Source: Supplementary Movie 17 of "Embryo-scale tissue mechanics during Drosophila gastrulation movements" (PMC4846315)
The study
The authors film whole Drosophila embryos by multiview light-sheet microscopy in early gastrulation, and use an infrared laser to fix chosen groups of cells to the immobile vitelline membrane, to test how different regions of the epithelium take part in mesoderm internalisation.

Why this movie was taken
It belongs to a series in which the fixation is placed at different positions around the circumference; here it is dorsal. The caption says two dorsal cauterisations; the text and figure describe a single fixation at the dorsal midline, so the number is unsure. Cell outlines are grey (membrane marker, Gap43::mCherry in this study); cauterised tissue is very bright. The embryo surface is unrolled into a flat cylindrical projection: vertical is the circumference, horizontal the head-to-tail axis. Labels: D* dorsal (the same tissue shown twice, top and bottom), LL and LR the two lateral sides, V ventral. Printed clock: -4.34 to 15.64 min, 98 frames. Scale bar probably 100 µm, as in the matching figure.

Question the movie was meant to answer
With tissue fixed dorsally, how do the cells in the dorsal, lateral and ventral regions behave during early gastrulation?

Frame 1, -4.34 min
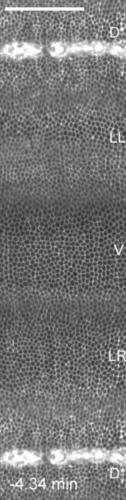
The early Drosophila embryo is a single sheet of epithelial cells wrapped around the yolk, enclosed by the rigid vitelline membrane. From other work, ventral cells expressing Twist and Snail recruit actomyosin to their apices, constrict and fold inward as mesoderm. Because the sheet is closed around the circumference, tissue leaving the ventral surface must be compensated elsewhere: lateral cells normally shift ventrally, while dorsal cells stretch and thin. Here, dorsal cells have been cauterised to the vitelline membrane, so the sheet is anchored opposite the future furrow. The test is whether the free tissue between this anchor and the ventral side can still yield enough to let the mesoderm in.

For now the epithelium is close to mechanically uniform. The membrane marker outlines small, roughly isodiametric cells dorsally, laterally and ventrally; ventral apices are still open, with no constricted stripe or furrow, and dorsal cells beside the anchor are not drawn out along the circumference. The dim bands flanking the ventral region probably reflect imaging rather than membrane loss. The anchor is a narrow head-to-tail strip of burned tissue with a short gap, and intact cells lie right up against it, so most of the dorsal epithelium remains free to deform.

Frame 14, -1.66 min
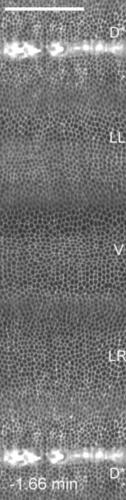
The ventral epithelium has begun to constrict its apices, while the rest of the sheet is still mechanically quiet. Apical outlines near the ventral midline have become finer and less distinct, and the central strip they occupy has narrowed from about 26 to 22 µm, by a similar amount along the whole visible midline. Cells on both flanks keep larger, clearer apices and edge 2–3 µm toward the midline. This convergence fits apical tightening in the prospective mesoderm better than a mere change of surface height or focus, although no furrow has formed.

Little pull seems to reach the sides or back yet. Lateral cells shift by less than 2 µm around the circumference, and cells beside the dorsal anchor stay compact rather than stretching toward the ventral side. The burned tissue fades and its rim shrinks, most obviously in the segment to one side of the gap, but its main clumps stay put. That suggests bleaching or settling of damaged material rather than release from the vitelline membrane, so the anchor has yet to be tested under load.

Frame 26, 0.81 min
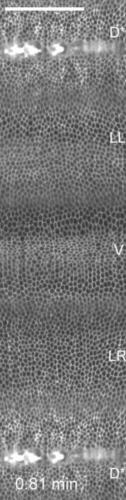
Apical constriction now seems to be under way in the prospective mesoderm. A stripe of ventral cells along the midline has gradually become finer-meshed and brighter in the membrane marker, as expected when shrinking apices crowd their membranes together. Cells on both flanks keep larger, open apices, and some next to the stripe look drawn out around the circumference, probably an early pull from the contracting cells. This strengthens the earlier reading of uneven tightening, though no furrow has opened.

The lateral epithelium still shows no clear ventral shift, so the contraction is probably being absorbed locally. The main dorsal clumps stay put, while the burned segment beyond the gap fades steadily without sliding ventrally, so fading alone does not show detachment. Near that segment, a small group of dorsal cells narrows into slanted, brighter outlines. This local crowding or buckling, perhaps caused by the burn, is not the broad dorsal stretching expected under ventral pull.

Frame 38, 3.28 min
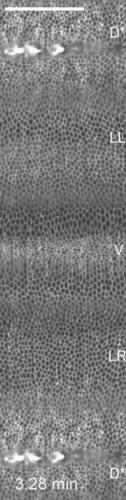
Apical constriction is strengthening in the prospective mesoderm, and its pull now clearly deforms the adjacent cells. Ventral apices have shrunk into a finer, less resolved mesh, with membrane-rich patches appearing unevenly along the midline and a few larger apices still among them. This fits actomyosin contraction that varies from cell to cell. Rows on both flanks have lengthened around the circumference and narrowed head to tail, as expected if constricting neighbours are stretching them. That supports the earlier hint of pull, although some blurring may mean the midline surface has begun to sink. No open furrow is visible.

The stretch in these flanking rows probably still absorbs most of the ventral shortening. Lateral membrane landmarks remain almost in place, and dorsal cells beside the burn show no broad circumferential stretching. The main burned clumps also hold position, while the segment beyond the gap has nearly faded out. The anchor is therefore not yet visibly limiting the ventral cells.

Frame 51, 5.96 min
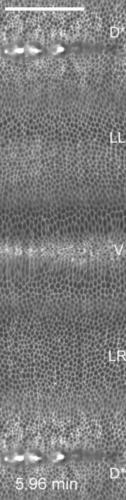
Apical constriction in the prospective mesoderm has more than halved the width of the central strip, from about 26 to 11–12 µm since the movie began, and by nearly the same amount along the whole visible midline. Toward one end, its fine mesh gathers into compact, membrane-rich clusters that persist and sharpen, separated by less dense stretches, while small apices remain visible elsewhere. Because the strip has narrowed evenly, the clusters probably mark where the surface has begun to dip rather than where cells constrict most, but no open furrow has formed.

The cells alongside bear more tension on both sides. Rows just outside the stripe are now about 35–45% longer around the circumference than at the start, as much on the LL side as on the LR side, where cells look like closely packed strips partly because of blur. Open apices beyond them creep about 3 µm toward the midline.

Farther out, lateral cells have still moved ventrally by no more than about 3 µm. Dorsolateral cells have instead drifted about 5 µm dorsally, so the tissue between them and the lateral cells is already 10–15% longer, while cells against the burn are slightly compressed. A similar dorsal drift in an unfixed embryo of this study suggests that the burn is not its main cause. The main clumps stay fixed, and the segment beyond the gap is now a dark strip.

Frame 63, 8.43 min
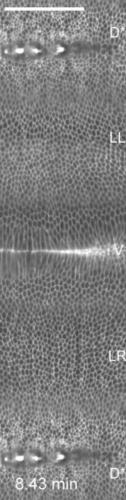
The mesoderm is now folding in, and the lateral epithelium starts to follow it. Ventral contraction becomes a furrow rapidly, starting at the end where the membrane-rich clusters stood, which supports reading them as the leading region. There the clusters and the mesh between them merge into a continuous bright line between about 7.0 and 7.6 min, and closure then spreads along the midline, leaving small constricted apices only toward the far end. Behind this front the line thins and dims as constricted apices leave the surface, probably carried inside.

Cells flanking the furrow are drawn into long circumferential strips, now on both sides and reaching close to the closing line. The tissue beyond them moves ventrally as a graded whole: ventrolateral cells by 7–10 µm and lateral cells by 4–5 µm in this interval, accelerating to about 3 µm/min. The LR epithelium develops a narrow, dark circumferential line, perhaps a shallow groove of uncertain cause.

The burned clumps hold their position, and cells right against them are compressed rather than stretched. Between them and the moving lateral cells, however, the dorsolateral tissue is now about 13% longer than at the start. Dorsal anchoring therefore does not block furrow formation, and the sheet yields both beside the furrow and on the shoulders of the anchor.

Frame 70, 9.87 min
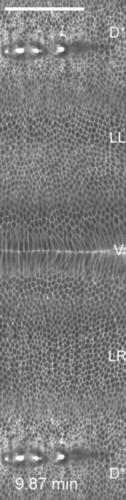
The mesodermal furrow now closes along almost the whole visible ventral midline, sweeping into the end that had lagged, while lateral tissue moves ventrally at its fastest. At the moving front, the fine apical mesh first resolves into two membrane-rich lips around a narrow dark slit, which then close into a single line. The front advances tens of micrometres in about 1.4 min, probably as constricted apices sink and the flanks are drawn together. Behind it, a thin, faint, beaded line persists, probably where opposing cells meet over the internalised mesoderm.

Flanking cells remain strongly elongated around the circumference. Near the late-closing end, their midline ends tilt toward the unclosed region, and ventrolateral cells drift 2–3 µm that way, so the movement also has a head-to-tail component.

The lateral epithelium shifts ventrally by 5–6 µm in this short interval, close to 4 µm/min, and ventrolateral cells by 7–9 µm. The dark LR line weakens, so it was probably a transient crease or shading rather than a growing fold. The burned clumps and the cells against them hold still, so the dorsolateral tissue in between is drawn out and is now about 20% longer around the circumference than at the start. The anchor therefore stays fixed while its shoulders stretch to let the lateral cells go.

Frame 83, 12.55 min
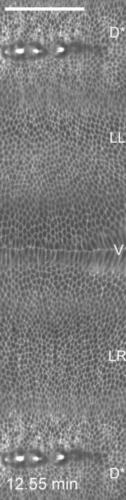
The ventral epithelium moves from closing the furrow to resealing over the internalised mesoderm, while the lateral sheet keeps flowing ventrally. The last membrane-rich apices at the late-closing end join the midline seam within about a minute, and the whole seam then thins and dims, probably as constricted apices move deeper.

The stretched strips beside the seam shorten, starting where the furrow closed first. Open, rounded LL-side apices now lie close to the seam there, and the LR-side band of strips narrows as the cells beyond it approach the midline by roughly 10 µm. The strips could be recoiling as ventral pull falls or tucking into the furrow; probably both contribute. At the late-closing end, slanted strips persist, as expected if this region lags.

The ventral approach is not confined to the seam. Lateral cells move 8–11 µm and dorsolateral cells 6–9 µm ventrally in 2.7 min, while the burned clumps stay fixed. The dorsolateral tissue between them is now about 30% longer around the circumference than at the start, and its apices are clearly enlarged. Dorsal cells at the free end of the burn also slide about 8 µm along the axis toward the clumps. The mesoderm can therefore internalise with the dorsal midline anchored, because lateral cells still travel and the tissue beside the anchor stretches.

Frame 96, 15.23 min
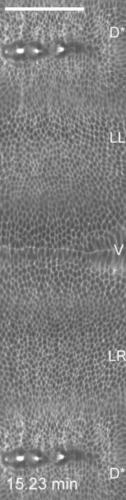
The ventral epithelium continues to reseal, while ventral flow slows at the sides and dorsal stretch and head-to-tail movement grow. Along most of the midline the seam fades to a faint, broken line. The stretched LR-side strips steadily shorten and give way to open apices close to the seam, through relaxation, tucking inward or both. The late-closing end still lags: its flanking cells stay elongated and fan around a slight kink in the seam, so local pull probably persists there.

Lateral cells move another 6–8 µm ventrally, slowing to about 2 µm/min, and dorsolateral cells move as far. Because the burned clumps hold firm, the tissue between is now almost 40% longer around the circumference than at the start, and stretching reaches cells within about 30 µm of the anchor.

Along the axis, the free end of the burn's dark tail and nearby intact cells move about 10 µm toward the clumps, faster than before, so this part of the burn is not holding the tissue. Near the late-closing end, lateral cells move 5–7 µm the other way. A circumferential line of membrane beside the anchor also sharpens, perhaps an early dorsal fold where cells crowd along the axis. Opposite dorsal and lateral flows fit early germband extension, in which other work finds that germband cells move ventrally and then begin to move posteriorly (PMC11081494).

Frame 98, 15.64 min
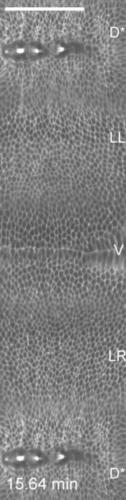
The ventral tissue keeps settling over the internalised mesoderm, and the sheet is still flowing when the movie ends. Lateral cells on both sides move another 1–1.5 µm ventrally in 0.4 min, with little axial movement except near the late-closing end, where they also drift about 1 µm toward that end. Dorsal cells near the burn's dark tail edge about 1 µm the other way, toward the fixed clumps. These opposite drifts continue the pattern expected of early germband extension, which in other work carries ventrolateral tissue posteriorly (PMC11081494), so the late-closing end is probably posterior.

The seam stays faint and broken, and strips at the late-closing end remain elongated, though open apices seem to encroach on them slightly.

The burned clumps have not moved. Over the whole movie, then, dorsal midline anchoring did not prevent mesoderm internalisation: lateral cells travelled roughly 25–30 µm ventrally, and the dorsolateral tissue between them and the anchor lengthened by nearly 40%. Deformation was strong beside the furrow but was shared around most of the circumference.

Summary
The early embryo is a closed epithelium, so surface lost at the ventral side must be replaced by other cells stretching or moving. At -4.34 min cells were small and nearly isodiametric everywhere, with burned tissue on the dorsal midline. Ventral apices then narrowed into a fine, membrane-rich stripe, whose central strip shrank from about 26 µm to 22 µm by -1.66 min, 18 µm by 0.81 min and 11–12 µm by 5.96 min. From other work, Twist and Snail drive this through apical actomyosin. Neighbours lengthened around the circumference by 3.28 min. The furrow closed from one end between about 7.0 and 7.6 min and was nearly complete at 9.87 min. As it closed, lateral cells moved ventrally at up to about 4 µm/min, covering roughly 25–30 µm by the end, and the dorsolateral tissue between them and the anchor lengthened by nearly 40%. By 12.55 min the mesoderm had left the surface. By 15.64 min the seam was faint and broken, one end still lagged, and opposite dorsal and lateral axial flows were under way. The main burned clumps held position throughout.

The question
Largely answered for this embryo. With the dorsal midline fixed, ventral cells constrict, fold (8.43 min) and reseal (12.55 and 15.64 min). Beside the furrow, cells stretch strongly and then shorten or disappear inward. Lateral cells barely move before about 6 min, then shift ventrally as a sheet with little lasting stretch. Dorsal cells against the burn are first compressed, while dorsolateral cells stretch around the circumference and enlarge their apices by about 40–55%. In the study's unfixed embryo, lateral cells move a similar 22–26 µm by the same clock time, so fixation confined to the dorsal midline slows neither this movement nor internalisation in any obvious way. In its embryo with bilateral cauterisations, by contrast, ventral cells constrict but do not stay folded in, and large apices are open again at the ventral surface by 40 min. These comparisons rest on single embryos, and strain does not show which tissue actively generates force.

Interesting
First, the furrow closes directionally, with its front crossing about 80 µm in roughly a minute around 8 min. The constricting strip had narrowed evenly along the axis beforehand, so folding seems to spread rather than constriction. In other work myosin accumulation and apical constriction are uniform along the axis while the furrow propagates from the middle toward the poles (PMC9187723). I am confident of the sequence, less sure of the mechanism. Myosin imaging, and laser cuts ahead of the front, could test it.

Second, the anchor may concentrate dorsal stretch on its shoulders. Dorsolateral tissue lengthens by nearly 40% here, against about 17–24% in comparable tissue of the unfixed embryo, where the dorsal midline is free to stretch too. A dark, lens-shaped rim also becomes more distinct around the clumps from 5.96 min onward, as if tissue were pulling away or sinking there, though wound spreading or bleaching could contribute. More embryos, cross-sections and recoil cuts beside the anchor would test this.

Third, dorsal tissue shortens along the axis by about 25%, and the free end of the burn's tail slides roughly 20 µm toward the clumps from 8.43 to 15.64 min, while lateral cells near the late-closing end move the other way. The unfixed embryo shows similar dorsal shortening, so this is probably early germband extension more than wound contraction. It also means that the faded tail does not hold the tissue firmly. Longer filming and embryos defective in germband extension would help.

